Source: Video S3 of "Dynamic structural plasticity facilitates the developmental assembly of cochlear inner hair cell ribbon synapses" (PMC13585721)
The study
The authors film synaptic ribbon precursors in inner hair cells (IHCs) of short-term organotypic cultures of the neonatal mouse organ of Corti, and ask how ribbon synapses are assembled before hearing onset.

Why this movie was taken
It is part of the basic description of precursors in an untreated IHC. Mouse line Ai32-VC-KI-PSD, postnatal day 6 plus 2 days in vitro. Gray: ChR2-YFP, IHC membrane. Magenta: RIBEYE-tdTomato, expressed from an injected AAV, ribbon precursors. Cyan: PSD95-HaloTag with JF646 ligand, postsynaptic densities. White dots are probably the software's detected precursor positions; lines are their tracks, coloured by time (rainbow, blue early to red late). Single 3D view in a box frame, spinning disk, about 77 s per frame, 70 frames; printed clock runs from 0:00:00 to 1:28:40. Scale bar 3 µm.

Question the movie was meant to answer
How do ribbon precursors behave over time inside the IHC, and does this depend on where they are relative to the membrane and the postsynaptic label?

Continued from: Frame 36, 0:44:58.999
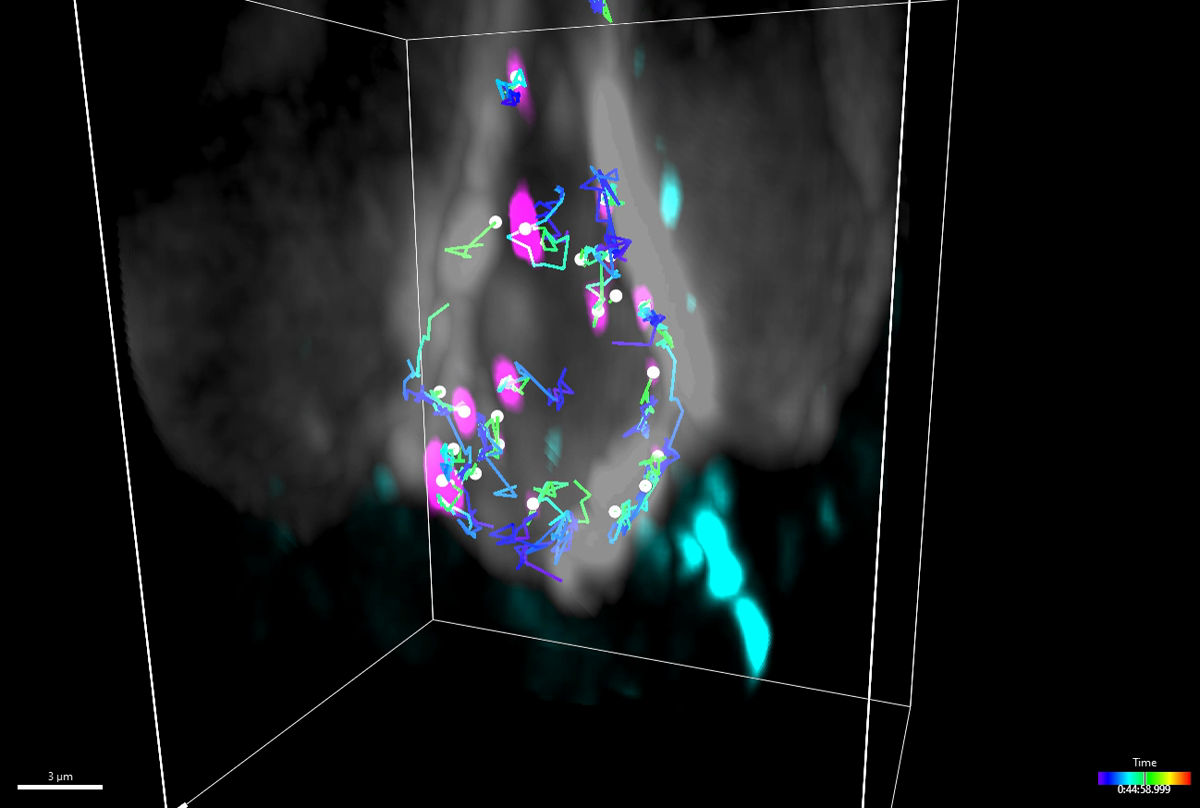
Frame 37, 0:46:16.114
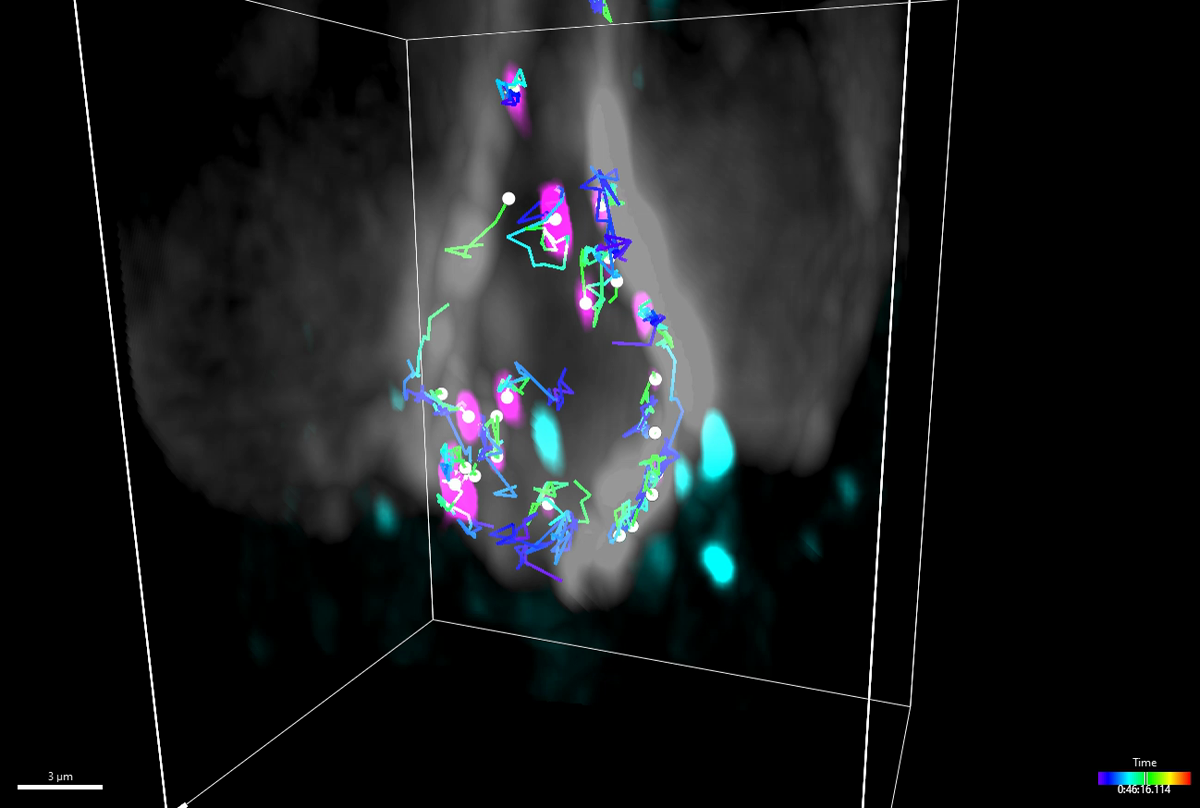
Precursors in this hair cell again move individually. The large upper precursor runs about 1.1 µm away from the wall beside it in one 77-s interval, while the lower member of the once-converging pair shifts about 0.5 µm. Their centres draw closer, from roughly 4 to 3 µm, but they do not touch. The largest basal precursor also moves about 0.5 µm inward, and the mid-cell one slips slightly basally. The dim membrane precursor on the opposite wall barely moves, so drift of the whole cell cannot explain the larger run; motor transport could, though one step cannot separate it from free movement. The dim precursor remains the best candidate for a tethered one.

PSD95 rearranges without a matching RIBEYE response: the outer chain gives way to separate patches, and a faint mid-cell patch brightens sharply, about 2 µm from the nearest large precursor. Such rapid change is unlikely to be synapse assembly; moving boutons or label in other planes are likelier. RIBEYE on the basal flank is too faint to show whether the nearer patches hold it.

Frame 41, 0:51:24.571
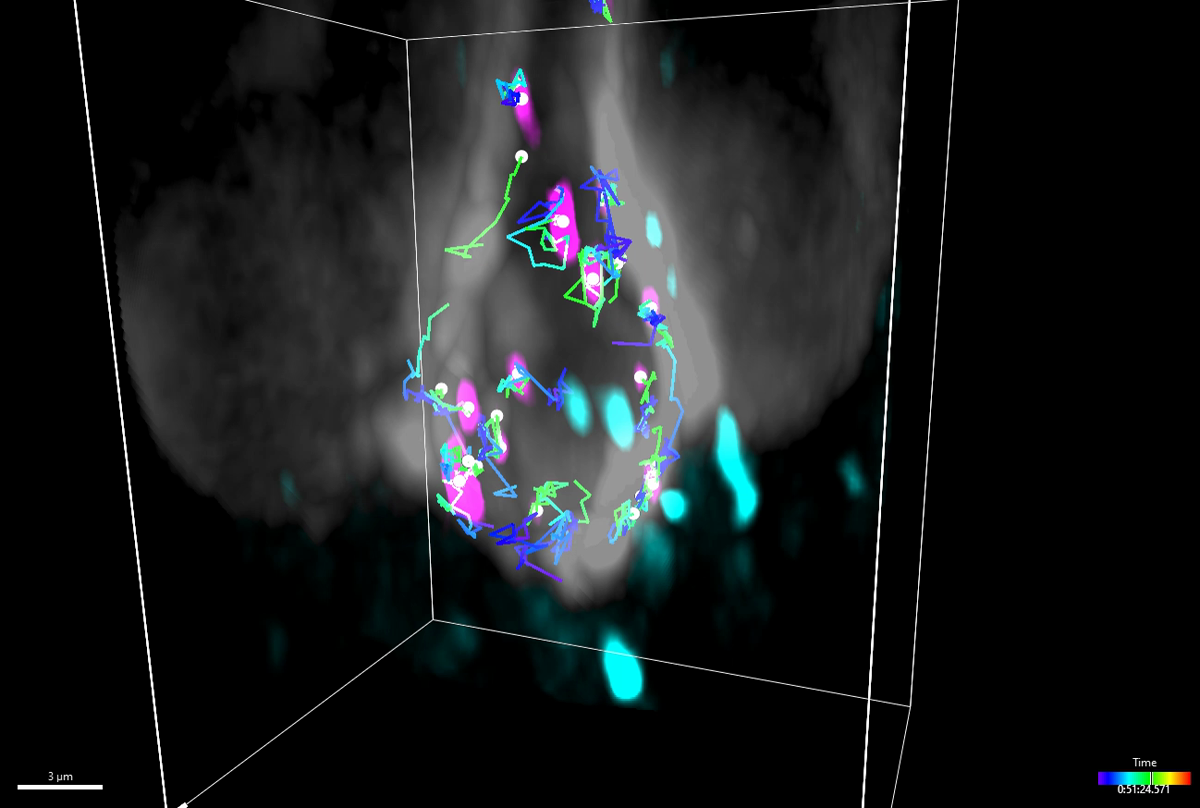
The two precursors that earlier met and parted have met again, and this contact is lasting longer. The lower one first moves about 0.8 µm away, deeper into the cell, then reverses by about 1 µm so that it lies against the large upper precursor by about 48:50. They are still touching at 51:24, about 2.5 min later, whereas their previous contact was gone within one 77-s interval. The large one hardly moves, so the smaller one does the travelling. RIBEYE still forms two bodies with centres about 2.3 µm apart, so this is at most tethering that could precede fusion, and overlap in depth remains possible. The mid-cell precursor separately shifts about 0.9 µm apically, mostly in one interval.

On the basal flank, RIBEYE is visible again from 50:07 within the area its tracks have occupied, next to a compact PSD95 patch at 51:24. This supports local retention. The dim membrane precursor also stays put while PSD95 patches come and go beside it, so its position does not follow their changes.

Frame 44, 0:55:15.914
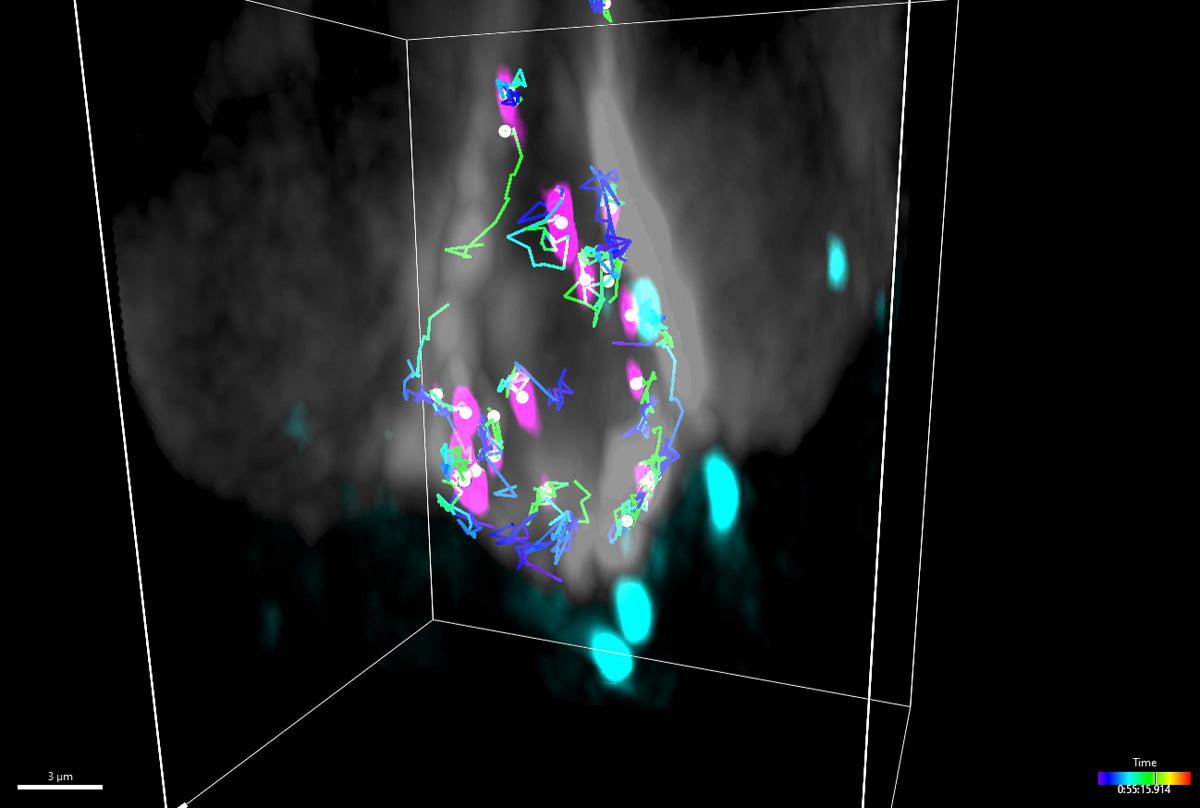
The renewed contact between the two precursors is holding: they have touched for about 6.5 min with little net movement, far longer than their first encounter. RIBEYE still forms two bodies, centres about 2.2 µm apart, so prolonged tethering is likelier than completed fusion, and overlap in depth remains possible. The largest basal precursor and its upper neighbour also come into contact by 53:58, their two RIBEYE bodies meeting at a narrow waist.

The mid-cell precursor reverses its recent move, slipping about 0.9 µm basally. A faint tracked precursor climbs about 1 µm in one interval, then stalls beneath the uppermost RIBEYE body, suggesting run-and-pause transport. RIBEYE reappears at the small basal precursor, so its earlier fading was not permanent loss.

The dim membrane precursor shifts about 0.7 µm inward, weakening my case for firm tethering. PSD95 appears on its inner side at 53:58 but its wall side at 55:15; such rapid rearrangement argues against a stable synaptic pairing.

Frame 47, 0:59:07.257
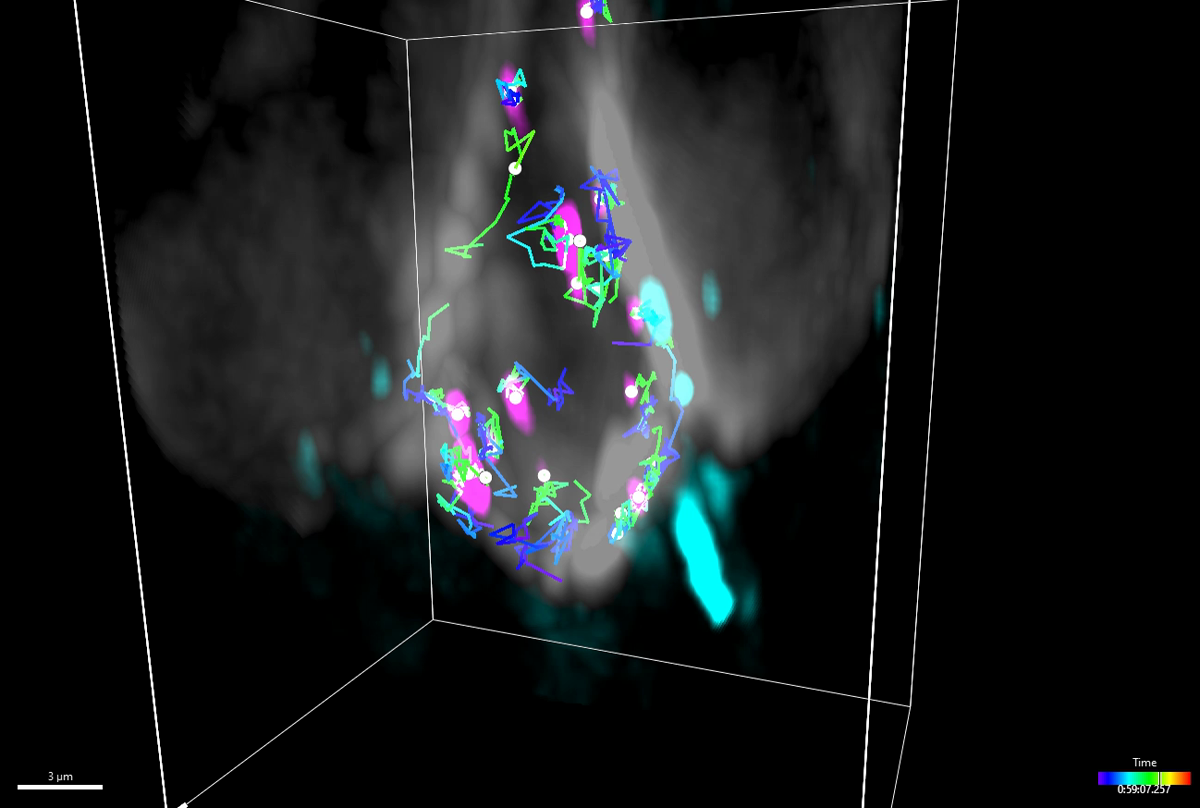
The two precursors that met again may now be moving from tethering toward fusion. After about 10 min of contact, the upper one shifts about 0.9 µm basally in the last 77-s interval while its partner barely moves, so their centres close from about 2.2 to 1.5 µm. RIBEYE now looks like one elongated body, but two positions are still tracked and earlier mergers reversed; alignment in depth would look similar. The large basal precursor and its upper neighbour also stay in contact.

The faint precursor below the uppermost RIBEYE body moves basally, back, then basally again by about 0.7–1.5 µm per step. This weakens my run-and-pause reading: loose diffusion or uncertain tracking of dim label fits as well.

The dim membrane precursor stays within about 0.3 µm, although the neighbouring PSD95 signal appears nearly 2 µm farther basally by 57:50 and beside it again at 59:07. Something other than this PSD95 signal, perhaps a presynaptic tether, probably holds it. The basal-flank RIBEYE also stays local while outer PSD95 patches rearrange.

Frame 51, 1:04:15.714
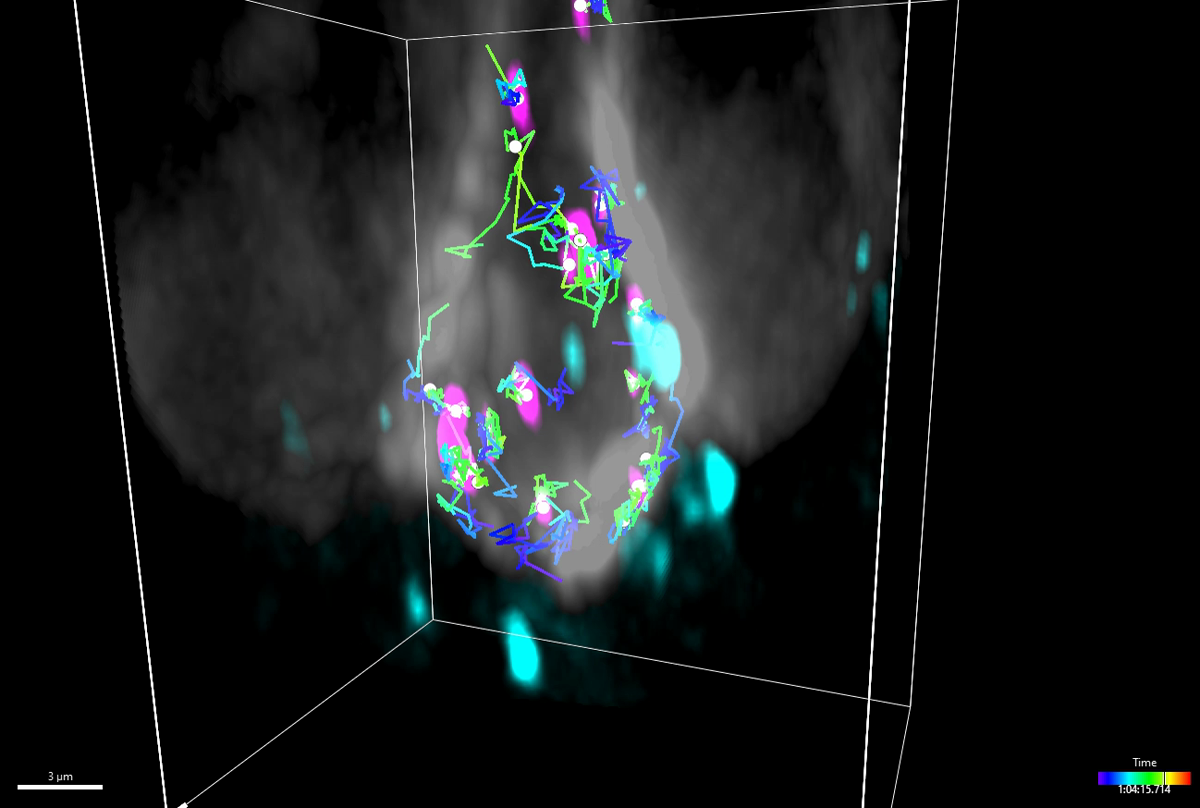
The precursors keep touching without a clear end point. The upper pair had not fused at 59:07: by 1:02:58 its lower member again forms a separate RIBEYE body, about 2 µm from its partner, and by 1:04:15 it has moved back to roughly 1 µm. A loose tether fits better than an irreversible merger. The basal pair draws closer. Between 1:00:24 and 1:02:58, most RIBEYE of the large precursor shifts about 1 µm up the flank, pressing against its upper neighbour. A waist still marks the two lobes, so this is contact or overlap in depth rather than a merged body.

A faint precursor runs about 2 µm basally toward the upper pair, then returns apically, so approach need not lead to capture.

The dim membrane precursor shifts only about 0.3 µm. PSD95 remains along this wall throughout, but its brightest part ends up over 1 µm farther basally, again pointing to retention that does not follow PSD95. Other PSD95 patches come and go within single intervals.

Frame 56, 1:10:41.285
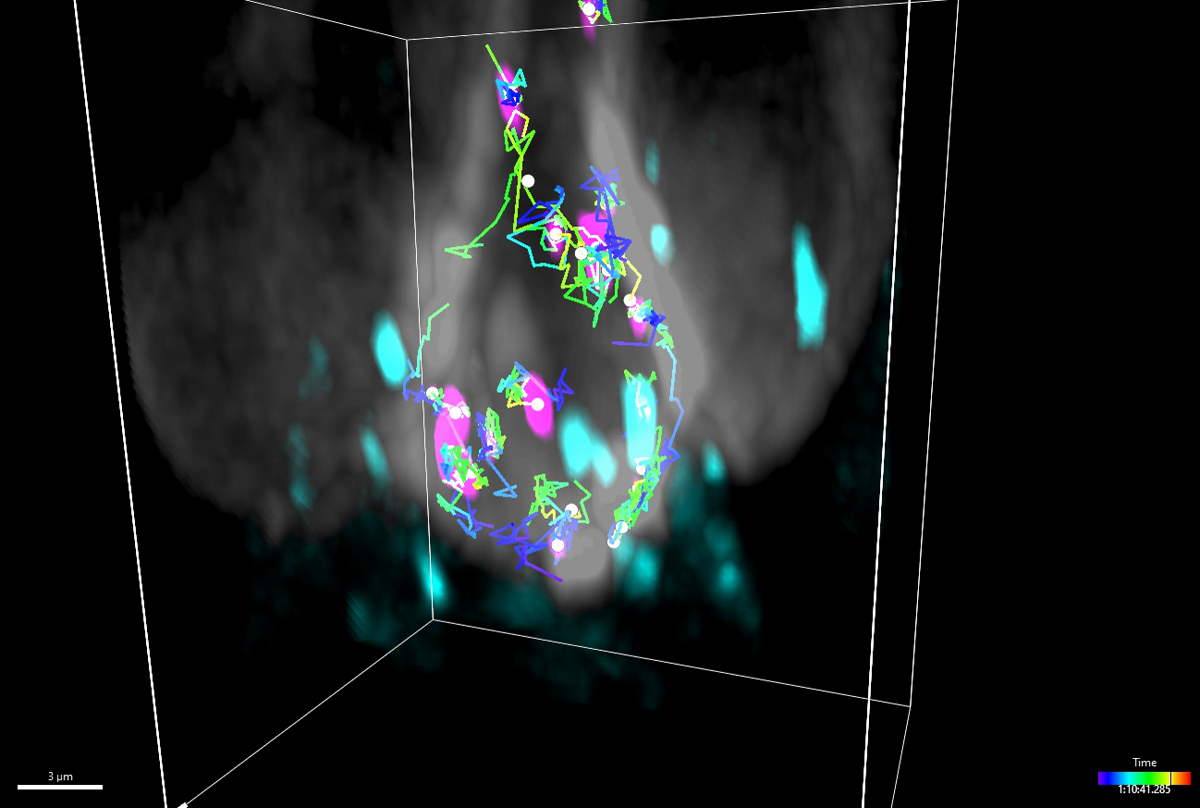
On the basal flank, long contact still falls short of fusion. RIBEYE of the large precursor and its upper neighbour stays continuous, more than 15 min after they met, but a waist keeps a small upper lobe distinct from a larger lower one in every interval, and separate positions are still tracked. Prolonged tethering or overlap in depth explains this better than merging. The upper pair is less settled: by 1:10:41 a small RIBEYE body lies beside the large one, roughly 1.4 µm away.

Smaller precursors keep shuttling between larger ones. The faint one climbs to the uppermost body by about 1:06:49, then drops over 2 µm, mostly in the last interval. Another faint tracked precursor near the upper pair reaches the dim membrane precursor by 1:10:41; capture would require it to stay.

The dim membrane precursor again holds within about 0.4 µm while PSD95 beside it ends up 2–3 µm farther basally after 1:08:07. That PSD95 overlaps another wall precursor that had barely moved, so this pairing arose from a change in PSD95, not from RIBEYE travelling to it, and may be transient.

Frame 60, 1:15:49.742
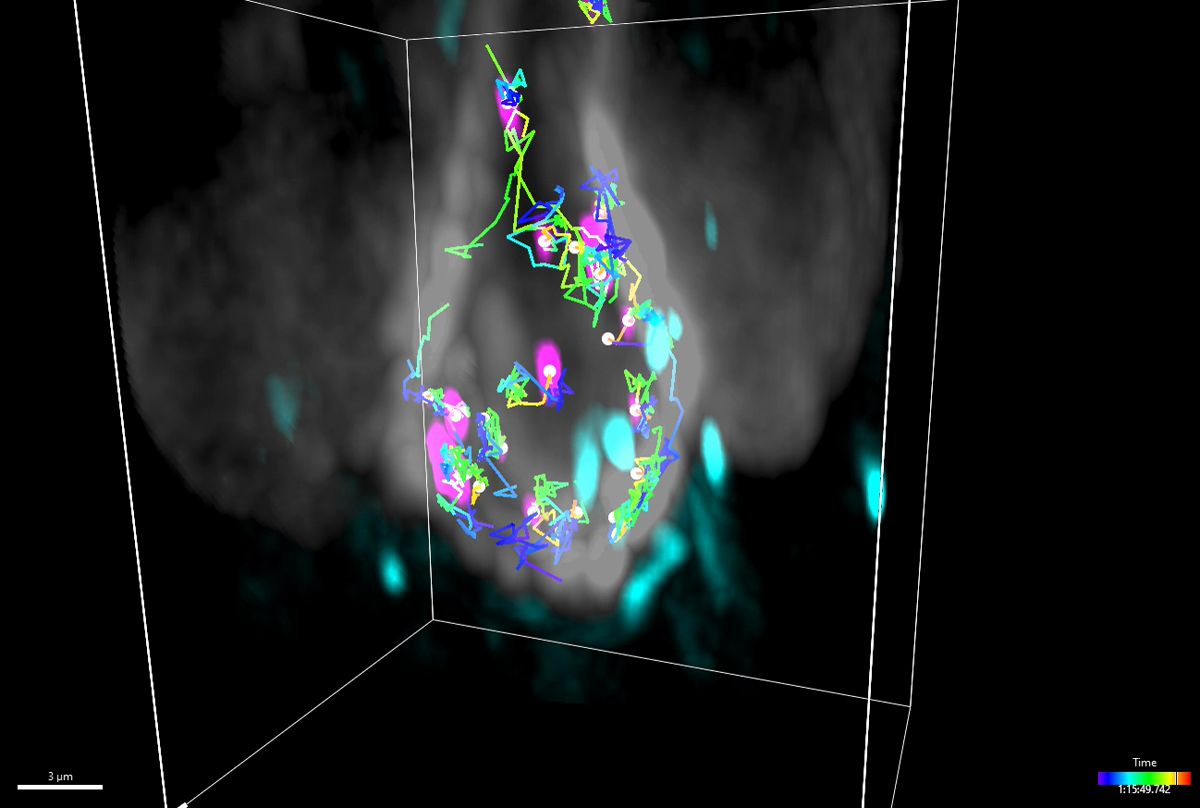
The basal-flank contact begins to loosen. The waist between its smaller upper and larger lower lobes deepens, and at 1:15:49 a thin dark line separates two RIBEYE bodies that lie against each other, with centres nearly 2 µm apart. The lower body also looks larger from 1:14:32, perhaps because it has come nearer in depth. Prolonged tethering or overlap fits better than completed fusion. The upper pair likewise keeps two tracked bodies about 1.6 µm apart.

The mid-cell precursor runs about 1 µm apically between 1:11:58 and 1:13:15, then nearly stops, another run and pause. The faint precursor that reached the dim membrane precursor has not merged: by 1:14:32 a tracked position lies about 0.9 µm to its inner side and remains there, although identities are uncertain so close together.

PSD95 leaves the wall precursor it had covered, which stays put, so that pairing was transient. At 1:15:49 PSD95 again lies beside the dim membrane precursor, which has moved only about 0.4 µm inward. Neither precursor follows these PSD95 changes, consistent with retention by something presynaptic.

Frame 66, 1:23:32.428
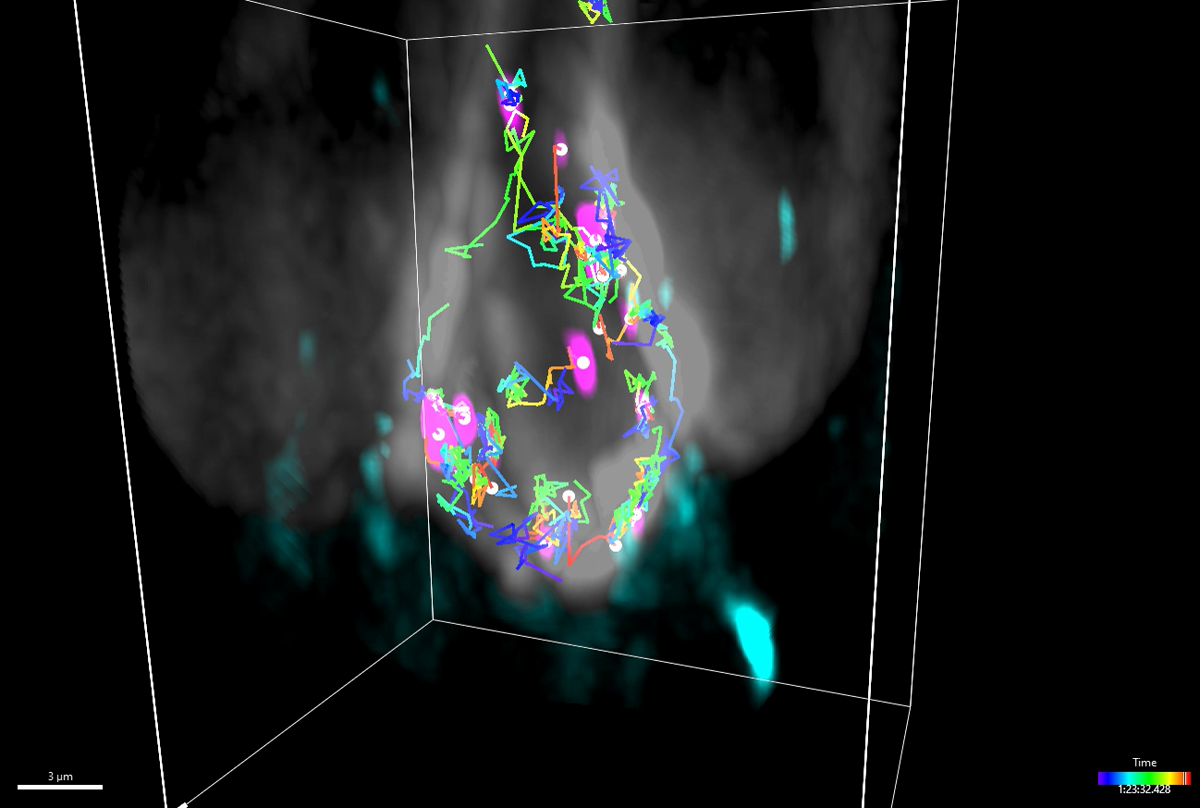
Proximity still does not commit precursors to fusion. The basal-flank pair comes apart outright by 1:17:07, when a gap divides two RIBEYE bodies about 1.7 µm apart. The larger then shifts roughly 1 µm apically, and at 1:23:32 the two lie side by side, about 1.1 µm apart but still distinct. Their long contact was therefore probably tethering or overlap, not fusion.

The small precursor beside the large upper one leaves abruptly, running almost 3 µm apically within one 77-s interval by 1:22:15, then stopping. RIBEYE moves with its track, so the run is real. Its length and apicobasal direction suit motor transport, though one interval cannot show the path taken. The mid-cell precursor advances about 1.2 µm toward the wall in two main steps. A faint tracked position leaves the basal wall and then rises over 2 µm, but its RIBEYE is too dim to confirm it.

PSD95 beside the wall is strong until about 1:19:41 and then largely fades, yet the dim membrane precursor and its basal neighbour barely move. Their short-term retention thus does not require bright PSD95 opposite.

